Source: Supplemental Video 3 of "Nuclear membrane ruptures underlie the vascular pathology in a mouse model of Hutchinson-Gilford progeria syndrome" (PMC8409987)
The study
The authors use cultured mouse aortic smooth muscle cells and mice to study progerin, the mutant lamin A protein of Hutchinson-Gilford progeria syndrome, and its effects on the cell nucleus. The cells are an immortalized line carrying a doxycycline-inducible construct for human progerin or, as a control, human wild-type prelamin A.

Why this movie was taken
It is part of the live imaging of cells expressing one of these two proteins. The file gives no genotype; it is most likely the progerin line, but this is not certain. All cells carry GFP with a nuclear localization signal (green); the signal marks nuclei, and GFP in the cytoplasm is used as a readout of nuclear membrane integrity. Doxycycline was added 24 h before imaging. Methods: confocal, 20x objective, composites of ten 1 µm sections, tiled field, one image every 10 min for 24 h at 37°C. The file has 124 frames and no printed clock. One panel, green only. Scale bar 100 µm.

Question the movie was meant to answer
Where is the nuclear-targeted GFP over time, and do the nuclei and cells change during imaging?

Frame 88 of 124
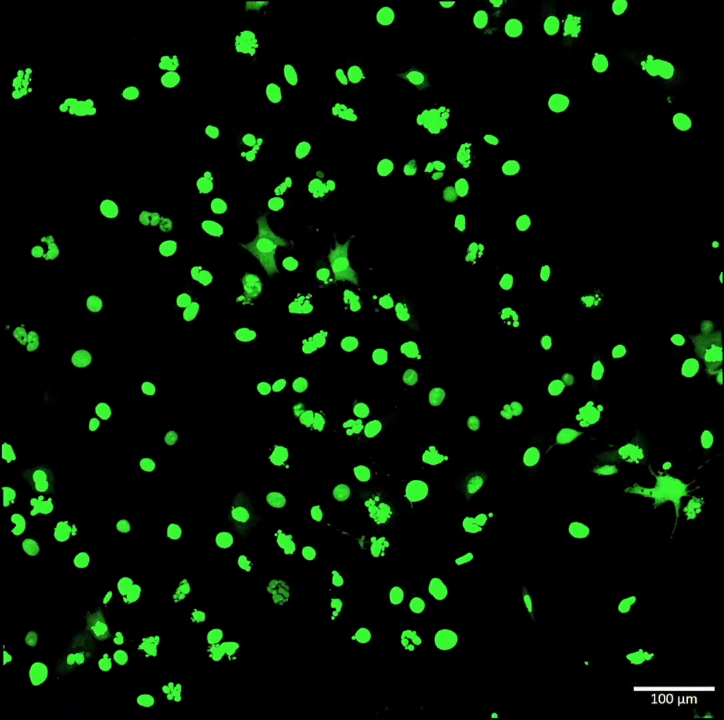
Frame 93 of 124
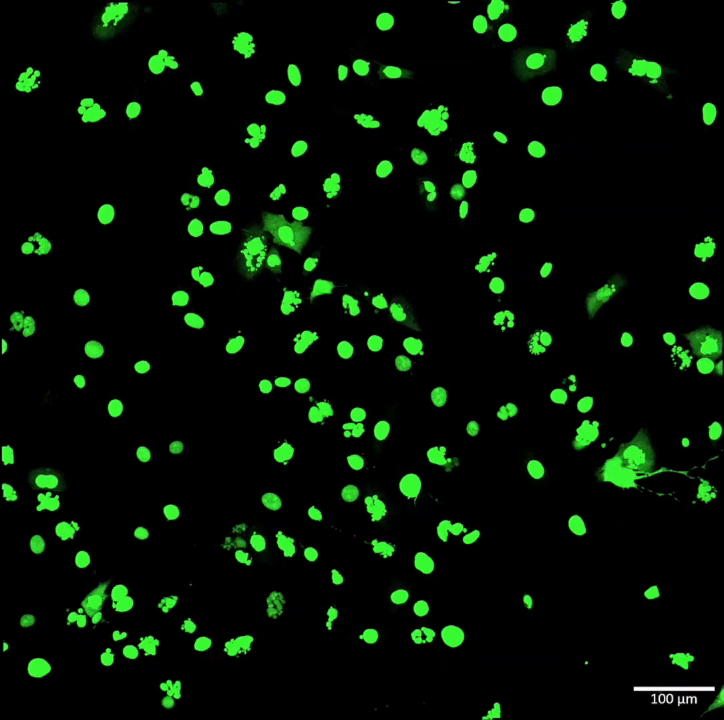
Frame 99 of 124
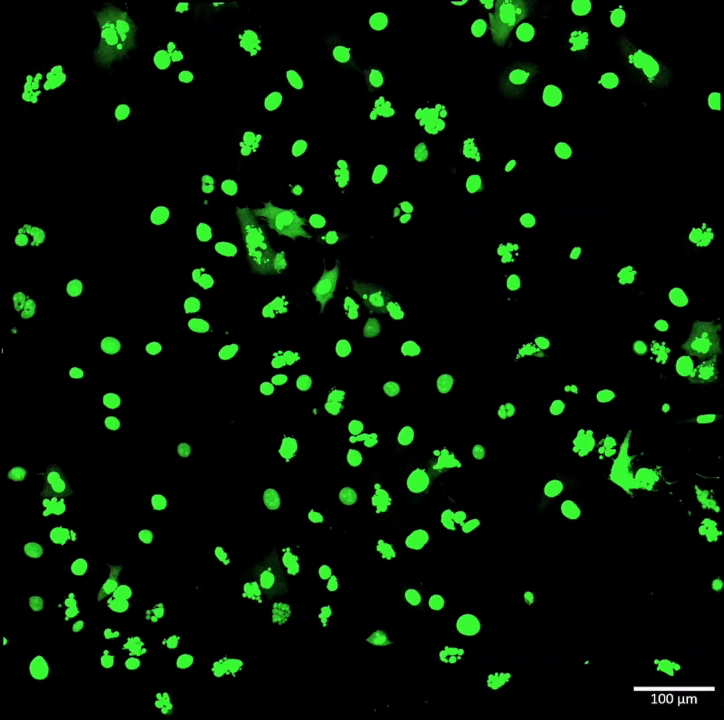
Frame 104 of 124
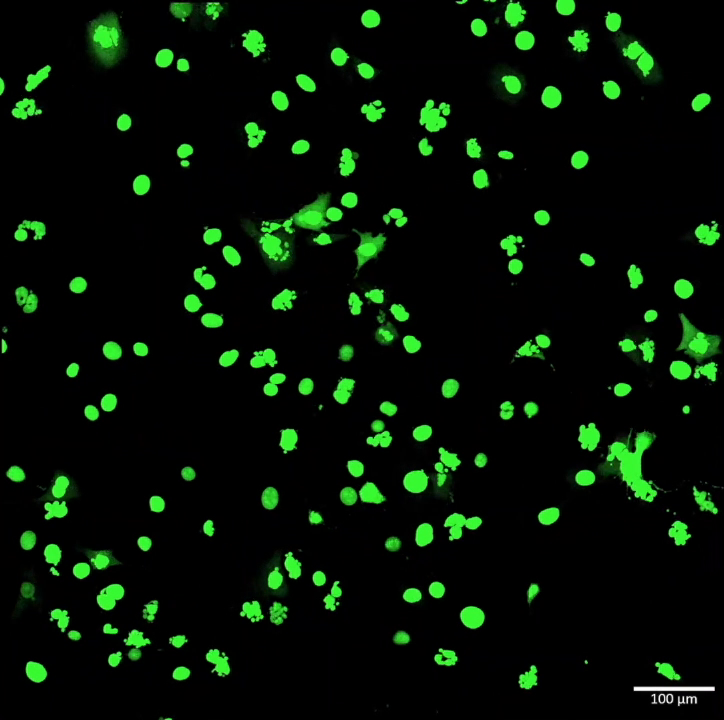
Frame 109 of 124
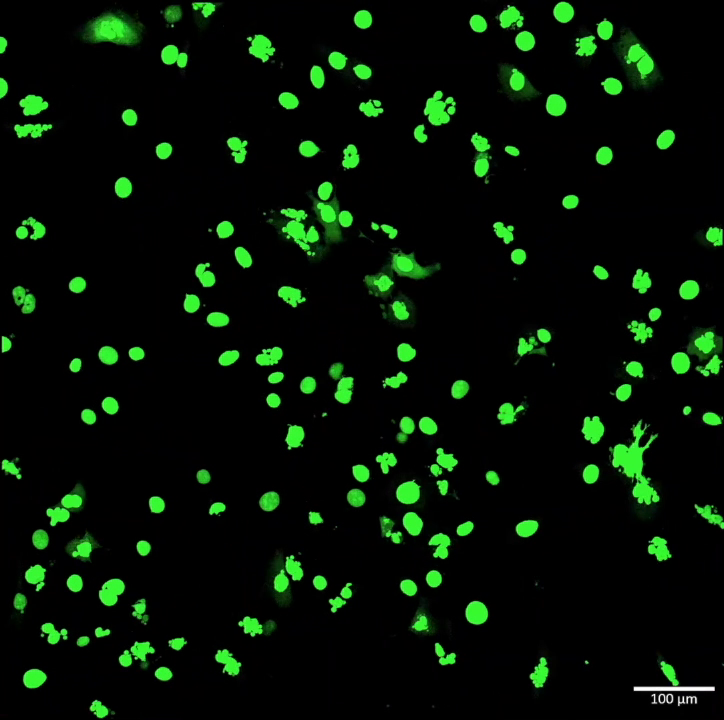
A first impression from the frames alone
One cell can be followed from dim sphere, through many micronuclei and hours of leakage, to a compact mottled body that is then gone. Seen: a dim sphere (82-86) becomes lobed (88), then many bright beads (90), in a spread cell that stays hazy to about frame 110. By frame 116 the beads and haze at that site are replaced by one compact, rounded body with dark spots, still present at 117. At 120 it is absent, while the two compact nuclei next to it remain. The notes followed only the first half. Inference: a heavily micronucleated cell may survive a few hours with a leaky barrier, then condense and die or detach. Micronuclei packing together before the cell moves away is an alternative. It would link failed division to cell loss, relevant to the fall in nuclear bodies during the movie.

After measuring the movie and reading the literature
Cells with shattered nuclei shrink, then vanish
A cell whose nucleus re-formed as many small pieces leaked on and off for several hours, collapsed into a blebbed, mottled ball and lost all signal; two other cells with broken-up nuclei ended similarly with no leak detected while they were measured, and several similar cells survived.

What could not be tested comes first: this file has no transmitted light, death marker, chromatin marker or genotype label. Death is inferred, and no cause is shown.

The first reader's sequence is real for the one cell described. It can be followed from frame 80 to 118. It becomes a dim sphere at 81-86, as a cell does when the nuclear envelope opens in mitosis. It then re-forms as a large nucleus with many small beads by 89-90. For about 25 frames it stays spread, and nuclear GFP leaks in cycles: haze is strong at 94-95, nearly gone at 98, back at 99 and 103, low at 108 and modest at 109-113. Then, within one step, it collapses. At 114 it is a compact core with faint blebs, at 116-118 a mottled rounded body, and at 119 nothing is left. Its neighbours are accounted for, so it did not walk away. Another dividing cell overlapped it at 98-103, which blurs single beads but not the main cluster.

Step sizes are uneven, unlike Video 2, so frames were probably dropped. The beaded phase lasted about 4 to 6 h.

One cell in Video 1, with transmitted light, shows what such a body is: it shrinks with blebs, turns mottled, then loses GFP while a dark remnant stays. The paper prints this cell in Figure 1E and says it died. By likeness, the target probably died too.

The causal reading is only partly supported. Two other lobed cells end similarly, at 116-123 and 96-99. Neither showed measurable haze for 46 and 26 frames before collapse. So in 2 of 3 collapsing cells a leak was not detected beforehand. Their earlier history and mitotic origin were not established, and short or faint leaks could be missed. Nor does micronucleation mean prompt death: of six cells tracked from frame 70, three persist to 124, one re-rounds and returns beaded, and two collapse. The neighbour that shattered at 98-102 also survives. No rate can be given.

Rupture followed by death is the paper's own result: 25/141 ruptured progerin cells died. Mitotic errors with progerin, nuclear lobulation after division and raised death of micronucleated cells are in print. What remains is a modest gap: scoring all cells, ruptured or not, by mitotic history with a death reporter. The same laboratory later arrested division to score ruptures, so that history would not be seen there.

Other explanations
Micronuclei pack together and the cell moves away: about 2%. Nearby objects are accounted for and the body stays in place at 116-118.

Live detachment or rounding for a new mitosis: about 5%. The beaded cell at (298,613) re-rounds as a dim smooth oval at 106-109 and returns as beads at 110-116; the target instead blebs and mottles. For the cell near (500,320), which condenses without clear mottling, this rival is less well excluded.

Focus or tiling artefact: about 2%. Neighbours unchanged, global shift at most 0.4 px in frames 106-124, no duplicate frames.

Leakage itself causes death: unresolved. It fits the target, and brief or faint leaks in the other two could be missed.

Phototoxicity: not excluded; there is no unexposed control. Nuclear objects in Video 2 rise from 133 to 216, but its genotype is unlabelled and its exposure may differ, so this is weak evidence against.

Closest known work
Nearest: PMC8409987 (opened, source). Same repeated leaks then death, with a similar final body. Left as new: following micronucleated cells to their end, and two collapses without a leak detected in the tracked window.

PMC7502055 (opened): HeLa H2B-GFP cells followed up to 96 h; death increased in micronucleated cells while most micronuclei persisted. Same mixed fate; differs in drug, cell type and no leak reporter.

PMC5029735 (opened): progerin with lagging chromatin and binucleated HGPS fibroblasts. Same mitotic link; differs in senescence rather than tracked death.

PMC13327547 (opened): lobulated progerin nuclei arise after mitosis in U2OS cells; no death in the passages read.

PMC12290114 (opened): same laboratory; mitomycin C arrest 'greatly facilitated' scoring of ruptures; progerin gives ruptures and stretch-induced death; no fate by micronuclei in the passages read.

PMC7529418 (opened): review; lamin-null fibroblasts rupture often yet rarely die.

PMC2851613 and PMC6274067 (abstracts only): fate of micronucleated or post-slippage cells.

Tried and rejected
Automatic detection of disappearing nuclei: 243 hits, dominated by fast-moving cells, so no death rate is claimed. Mottled-body search by texture: 77 runs, mostly live clusters, so mottled texture alone does not mark death. A first beaded-nucleus cohort found no cells at its threshold. Cohort of 20 lobed objects from frame 70: most tracks swapped cells, left the field or were lost; only six are used (numbers 2, 9, 13 persist; 4, 10 collapse; 17 re-rounds). Numbers 9 and 13 have few lobes. Too few and too selected for a survival comparison. Lobed-object counts in the main movie are roughly flat after frame 20, and Video 2 counts used a lower threshold and are not comparable. I did not test whether deaths explain the fall in nuclear bodies (162 to 132 groups, frames 1 to 121): clustering and field exit also lower it. No search found a report of smooth-muscle mitotic catastrophe in progeria in print here, which does not show there is none.

